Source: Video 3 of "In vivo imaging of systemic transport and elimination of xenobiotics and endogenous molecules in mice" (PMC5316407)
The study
The authors use two-photon microscopy in living, anaesthetised mice to image intact liver, kidney and intestine, using reporter mice, dyes and antibodies to show tissue structure, cells and the movement of fluorescent compounds.

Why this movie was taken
It is part of the basic description of liver cell types, here the sinusoidal endothelial cells (LSEC). The exposed liver of a Tie2-Cre x mT/mG mouse is filmed; no injury or test compound is mentioned. Red: membrane-targeted tomato in cells without Cre recombination, including hepatocytes. Green: membrane-targeted eGFP in cells that have expressed Tie2-Cre, intended to mark endothelium; green alone does not prove endothelial identity. Blue: nuclei (Hoechst). Dark channels lined with green are sinusoids, the liver's blood capillaries. Small arrows mark LSEC nuclei. Single panel; printed clock 0 to 59 min, about 10 s per frame (calculated from 357 frames). Scale bar 20 µm.

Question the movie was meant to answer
Where are the eGFP-positive cells in the living liver, what do they look like, and what, if anything, changes in and around the sinusoids over about an hour?

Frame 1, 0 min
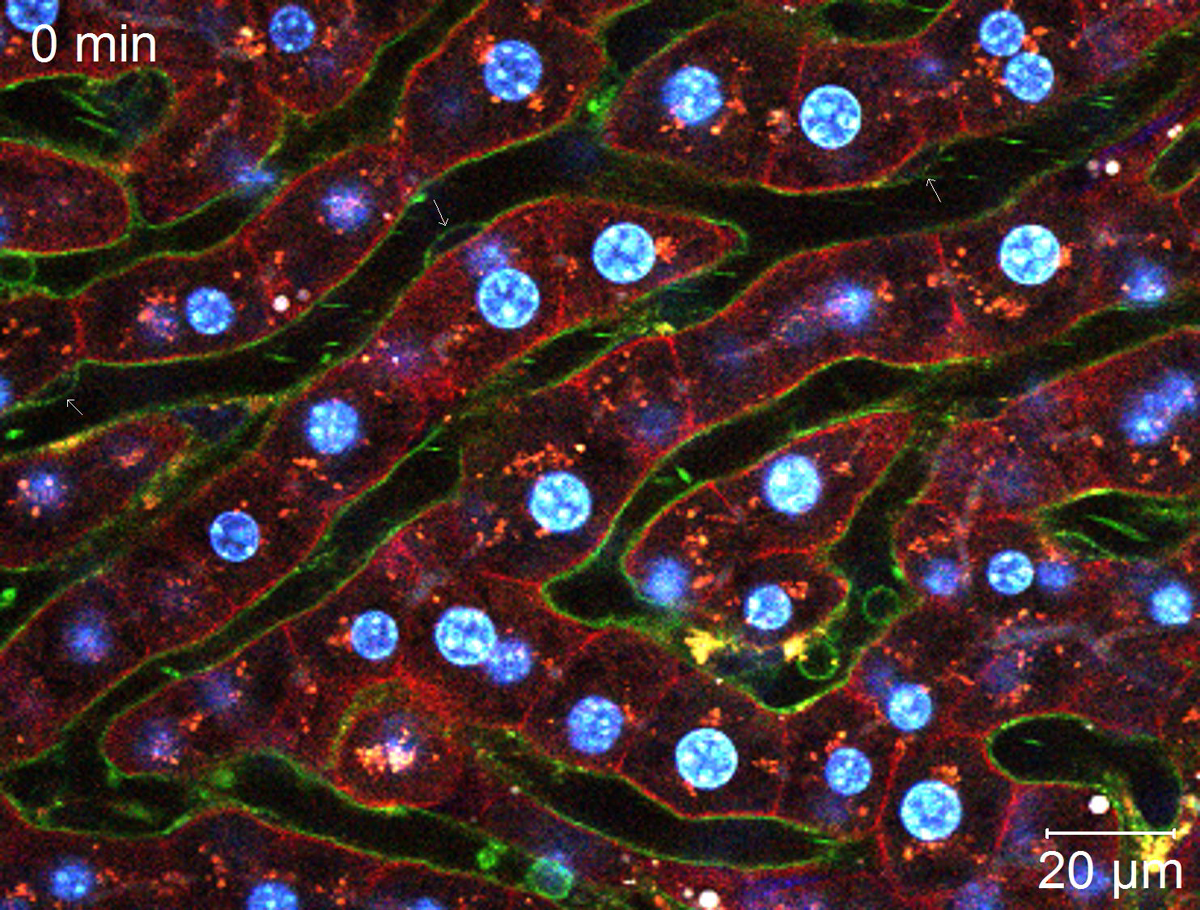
The liver here is working as an exchange surface: plates of tomato-labelled hepatocytes, some binucleate, lie between branching sinusoids, so nearly every hepatocyte borders blood. LSEC normally form a very thin, fenestrated lining that lets plasma solutes reach hepatocytes through the space of Disse while retaining blood cells; neither the pores nor that space is resolved here. The eGFP follows the sinusoid walls as an almost continuous thin line against the hepatocyte membranes, as expected for LSEC. At the arrows, the lining lifts over flattened profiles that bulge slightly into the lumen. Hoechst shows a faint nucleus at two of them and is not distinct at the third.

Tie2-Cre also recombines in blood-forming lineages, and the authors' legend says platelets and some immune cells carry eGFP here. Short slanted streaks in the lumens are therefore probably platelets smeared by flow, suggesting perfusion. The round, eGFP-rimmed bodies at the bend of one sinusoid, sharp enough to be slow or paused, are probably leukocytes, although no Hoechst nucleus shows inside. Clumps bright in both channels beside that lumen could be a Kupffer cell with autofluorescent contents; sessile Kupffer cells in the authors' LysM reporter film carry similar specks.

The tissue looks intact, with open sinusoids and clear hepatocyte borders. The coming hour tests whether the lining stays put while cells move through it.

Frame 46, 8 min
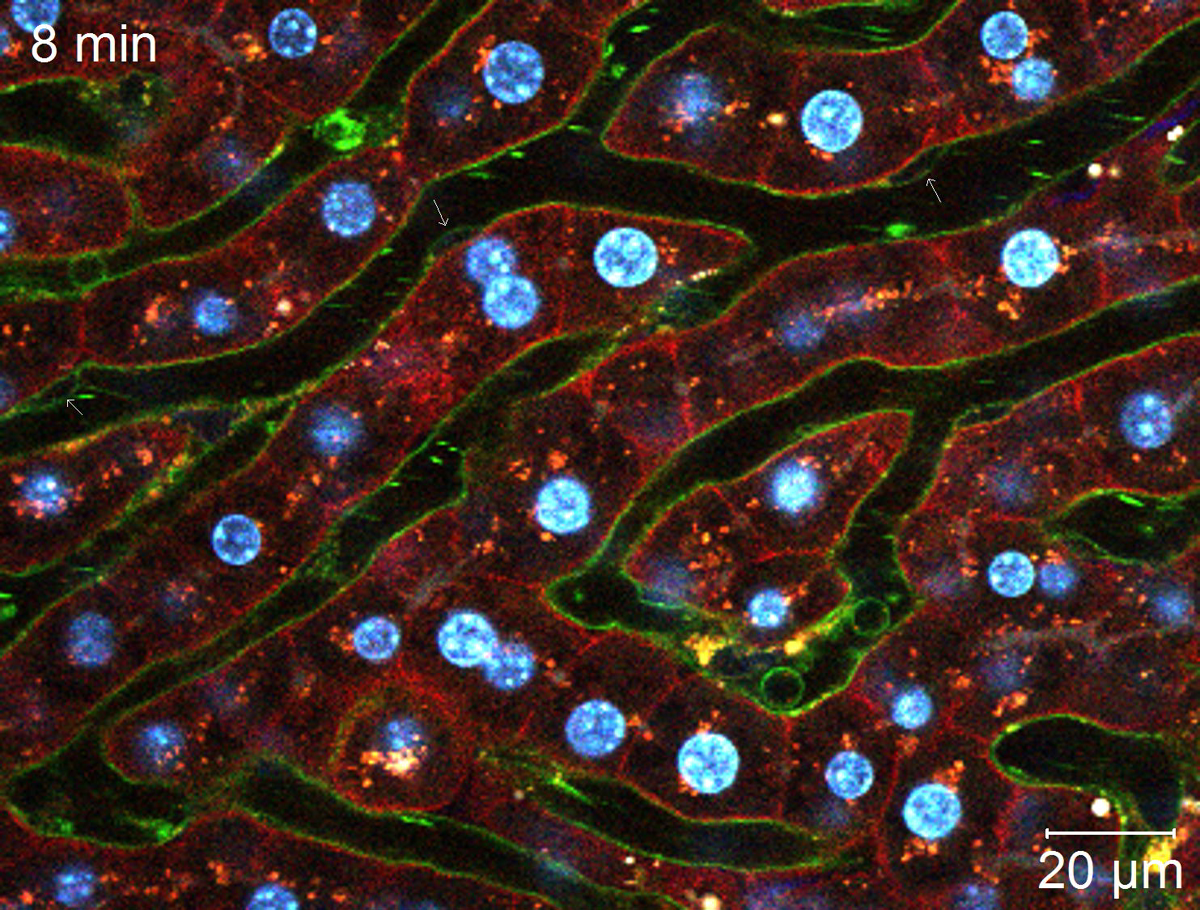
The sinusoids keep a fixed lining while blood-borne cells pass through or crawl inside them. The eGFP-positive wall still traces the same vessels, and the arrowed LSEC hold their places. Streaks in the lumens differ from scan to scan, which fits continuing flow; they are probably platelets, since red cells showed almost no reporter fluorescence in another mT/mG cross (PMC8037568).

In an upper sinusoid, a bright, irregular eGFP cell enters view at about 3 min and moves steadily along the vessel for roughly 35 µm until 7 min, stretching and changing outline as it goes. It then reverses by about 8 µm. That is one cell, visible in almost every scan, and a pace near 8 µm per minute with a reversal fits an intravascular leukocyte crawling on the endothelium better than one carried by blood. Its type is unknown.

At the bend, a round eGFP-rimmed body now sits about 7 µm farther along, so it is held only loosely. Its neighbour comes and goes and may be more than one cell. The dual-signal clumps stay put, as resident Kupffer cells might.

A small focus shift explains the clearer sinusoid junction and the hepatocyte's sharper second nucleus; neither is remodelling or division.

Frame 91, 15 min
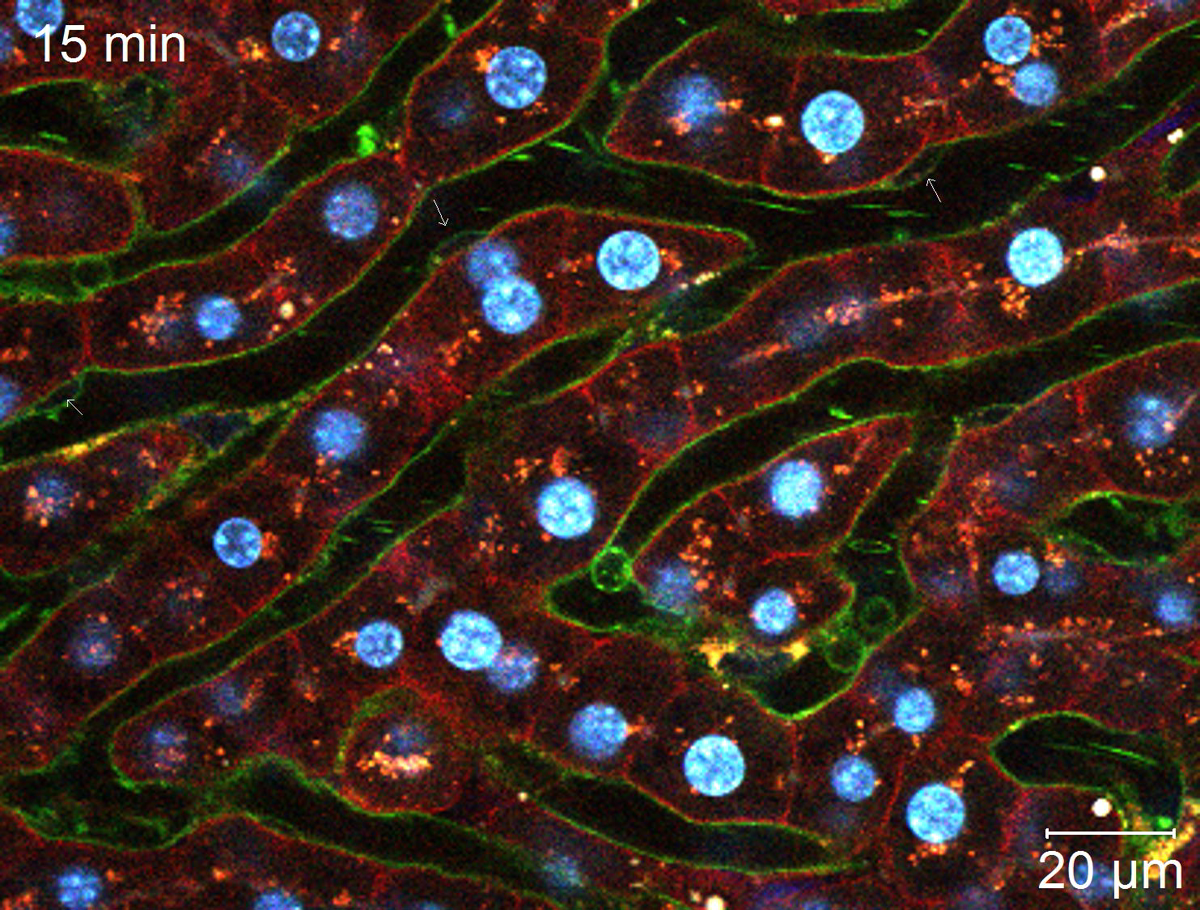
Slow or arrested blood-borne cells now interact with a lining that keeps its course. A round eGFP-rimmed cell, about 6 µm across and probably a leukocyte, appears at a sinusoid's narrow neck between 10 and 11 min and is still there at 15 min. It nearly spans the lumen, so size restriction could hold it as well as adhesion to LSEC; one optical plane cannot show whether blood still passes around it.

At the bend, the lower round cell barely moves until about 11 min, then shifts roughly 10 µm toward its neighbour by 15 min. That stop-and-go pace, far below normal blood flow, suggests crawling or intermittent adhesion, though sluggish local flow could also nudge it. The dual-signal clumps beside it stay put.

The upper bright cell lingers within a few µm, changing outline and showing less in the plane by 15 min: a pause after its apparent crawling. Streaks elsewhere still vary, consistent with continuing perfusion.

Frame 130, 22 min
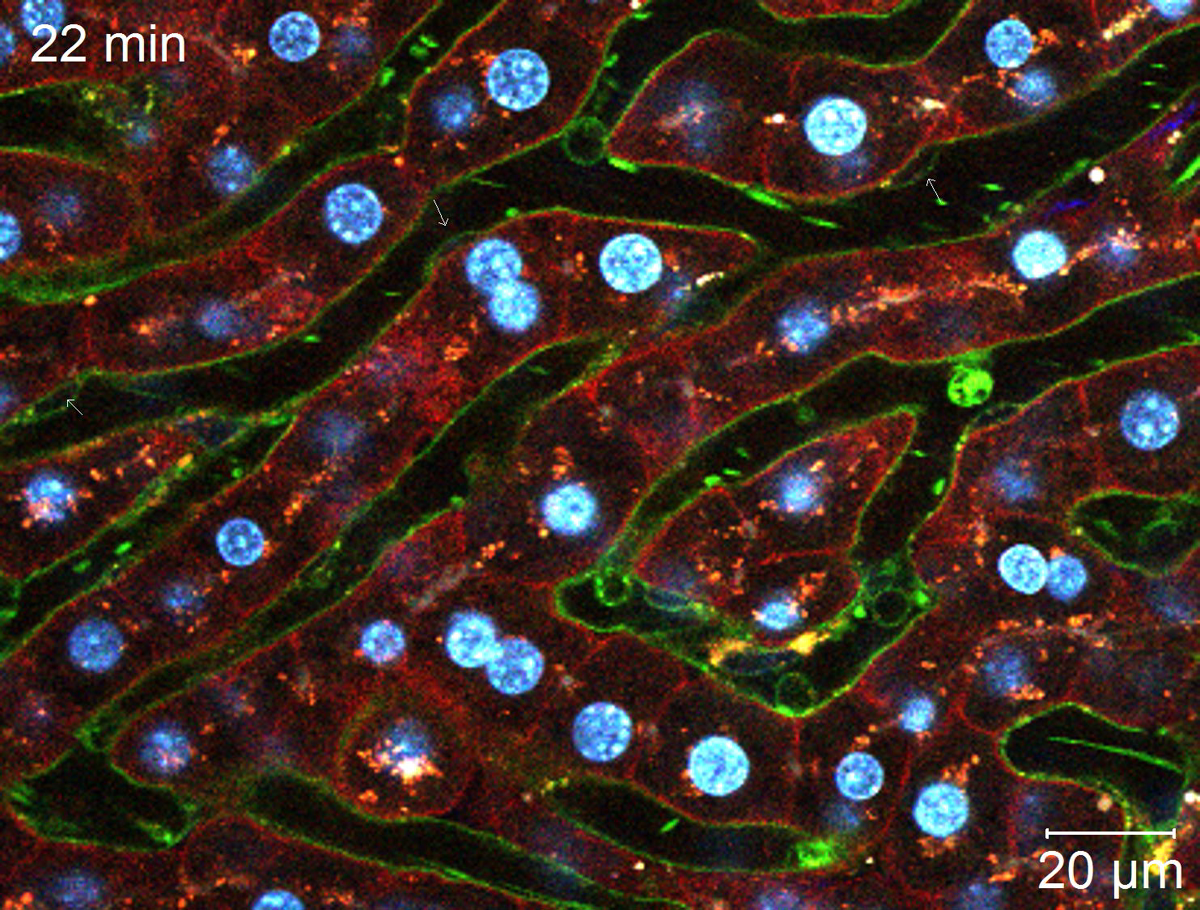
The sinusoids go on slowing blood-borne cells while the LSEC lining keeps its course. A bright eGFP cell, about 7 µm across, appears near a sinusoid junction by 19 min and advances roughly 14 µm to the branch mouth by 22 min. At about 6 µm per minute in an open lumen, it is probably a leukocyte crawling on the wall. Its dark internal gaps could be nuclear lobes or vacuoles; Hoechst there is no brighter than in empty lumen, so it cannot decide. Similar round cells with dark gaps are eGFP-positive in the authors' LysM reporter film, which favours a myeloid cell.

At the bend, the lower rimmed body jumps about 12 µm back to its former site between two successive scans at 16 min, then stays. More than a micrometre per second is far too fast for crawling, so a surge of flow probably carried it and it was not firmly attached. Its neighbour lingers, with small bright bodies, probably platelets, gathering beside it. The cell in the neck remains within a few µm.

Several luminal bodies look shorter and rounder at 22 min, perhaps from slower flow, but one scan cannot establish that. A focus shift brings other hepatocyte nuclei into view.

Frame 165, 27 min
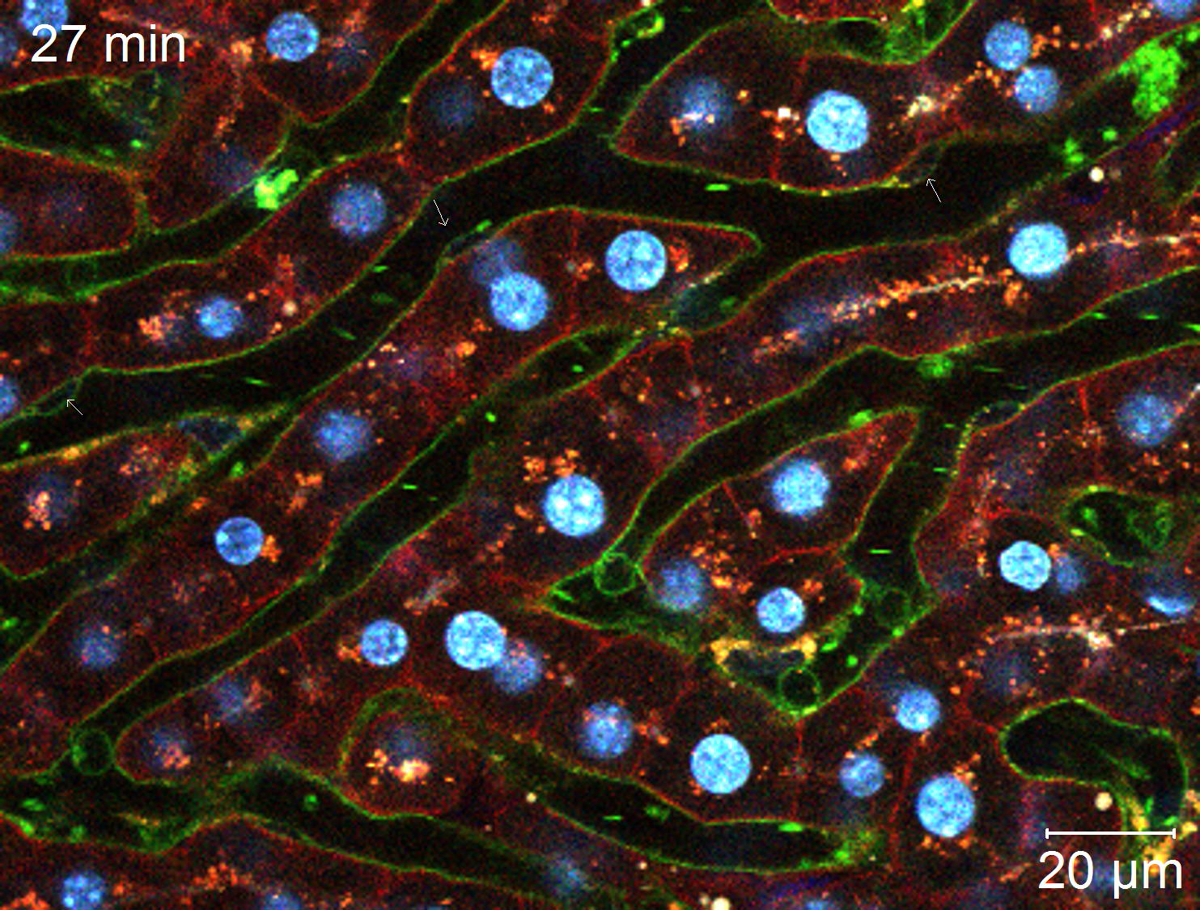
Platelets now begin to aggregate in the wide upper sinusoid, while the lining keeps its course. A granular eGFP mass appears there within about 20 s at 22 min and holds, roughly 8 by 12 µm. Nearby, scattered grains draw into a loose cluster at 23 min and a compact one by 24 min, opposite the mass and against the other wall. The authors' legend reports eGFP in platelets, and gathering from separate micrometre-sized bodies fits platelet aggregation better than one spread leukocyte. Together the masses cover about 100 µm² of lumen by 26-27 min.

Bright, irregular cells behave differently: they crawl. In a lower sinusoid, one stretches to about 15 µm and travels roughly 20 µm in 2-3 min. Two cells lie there from about 24.5 min and shift back the other way; by 27 min both have left the plane. In an upper sinusoid, another covers about 12 µm in the last minute. Shape change at this speed suggests myeloid leukocytes.

The round, thin-rimmed cells at the bend and neck barely move, suggesting adhesion or trapping; their type is unknown.

Streaks reappear, so the rounder bodies at 22 min did not mark lasting flow arrest. Focus shift explains the changed hepatocyte nuclei.

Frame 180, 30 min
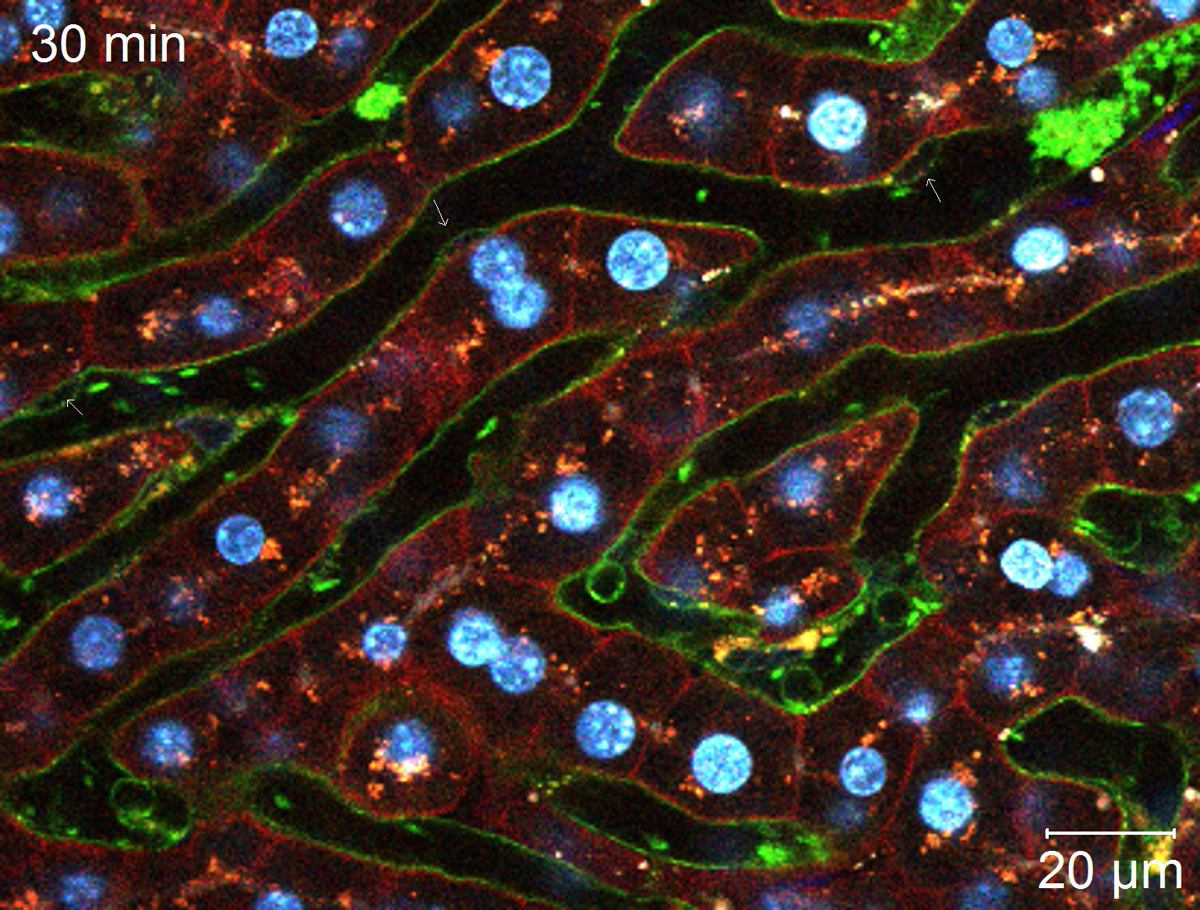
The platelet aggregates in the wide upper sinusoid loosen and then re-form as one larger clump. Around 28 min they spread into scattered grains, although a focus shift at the same time could account for part of that. The grains then draw together from 29 min, and by 30 min the clump is about 25 µm long and fills much of the lumen in this plane. The return of focus exaggerates the first step, but the last half-minute of growth happens at steady focus and is probably real capture of further grains. The mass shows many roughly 1-2 µm bodies with no evident nucleus, as platelets would. The trigger is unknown; surgery or laser exposure might contribute.

The upper bright cell advances about 20 µm in 2.5 min, steadily and without reversing, then looks rounder, strengthening the case for leukocyte crawling. The rimmed neck cell stays within about 2 µm, so it remains held. The arrowed LSEC and the lining hold their places.

Beside the right-hand sinusoid, a spot on a line between hepatocytes, probably a bile canaliculus, becomes bright in all channels. It stays bright through the focus shifts, so it may be a real local change in these hepatocytes.

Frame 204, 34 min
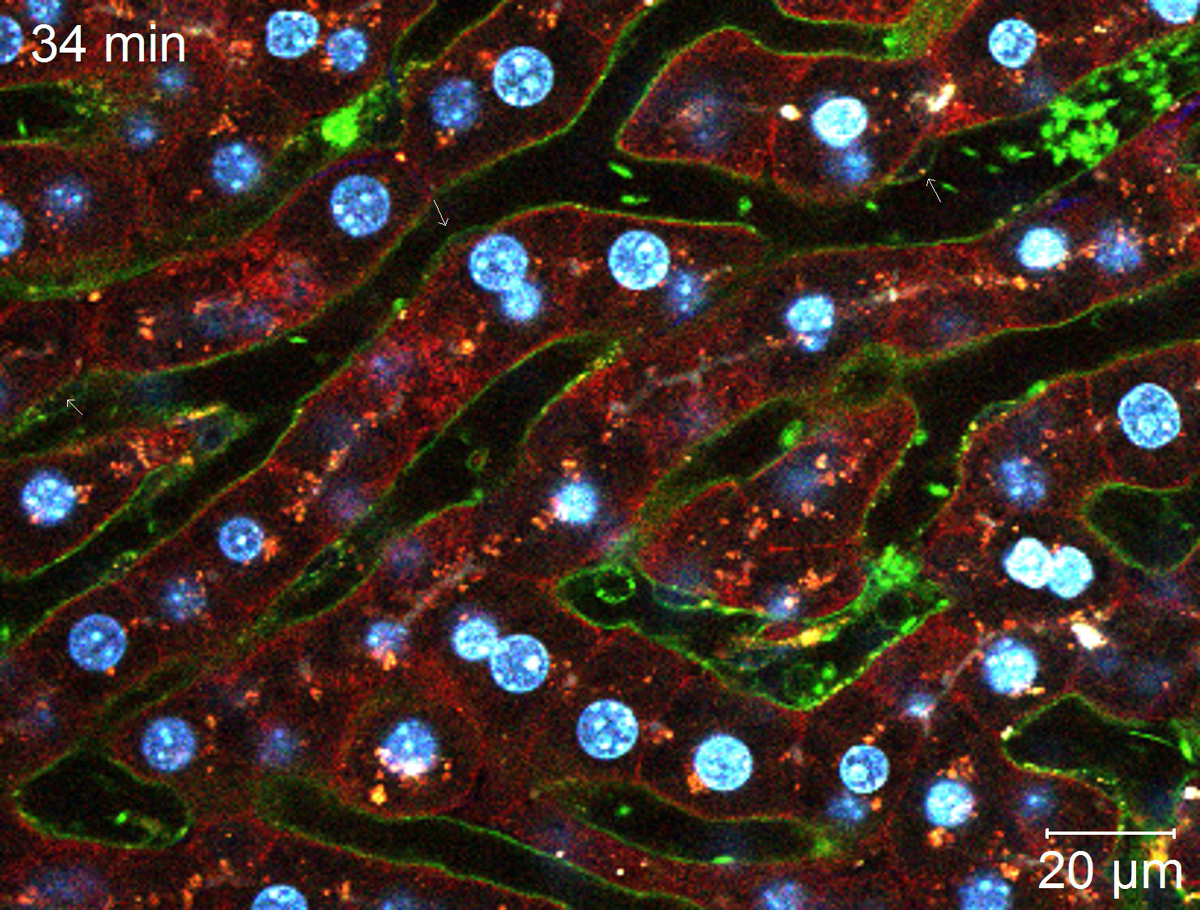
The large clump in the wide upper sinusoid first keeps growing, then loosens. It covers most lumen, about 200 µm² in this plane, near 32 min; small bodies scatter beside it from then, and by 33-34 min separate grains of roughly 2 µm have dark gaps between them and the covered area has fallen by about a third. This favours many platelet-sized bodies over one leukocyte. Platelet aggregates can be reversible where contacts are not locked by fibrin, so shear is probably pulling this one apart; a late focus shift may exaggerate the gaps but not the earlier scattering. Meanwhile a smaller cluster, about 8 µm, gathers at the bend beside a round rimmed cell, perhaps platelets adhering there.

The upper bright cell turns round: it edges forward until about 31 min, backs up roughly 17 µm by 33 min, then heads forward again. Two reversals within a few minutes suggest patrolling rather than drift in blood.

Beside the right-hand sinusoid, the bright patch on the probable canaliculus persists and enlarges.

The LSEC lining and open lumens persist. The film of eGFP across one junction at 34 min is probably obliquely cut wall, not constriction.

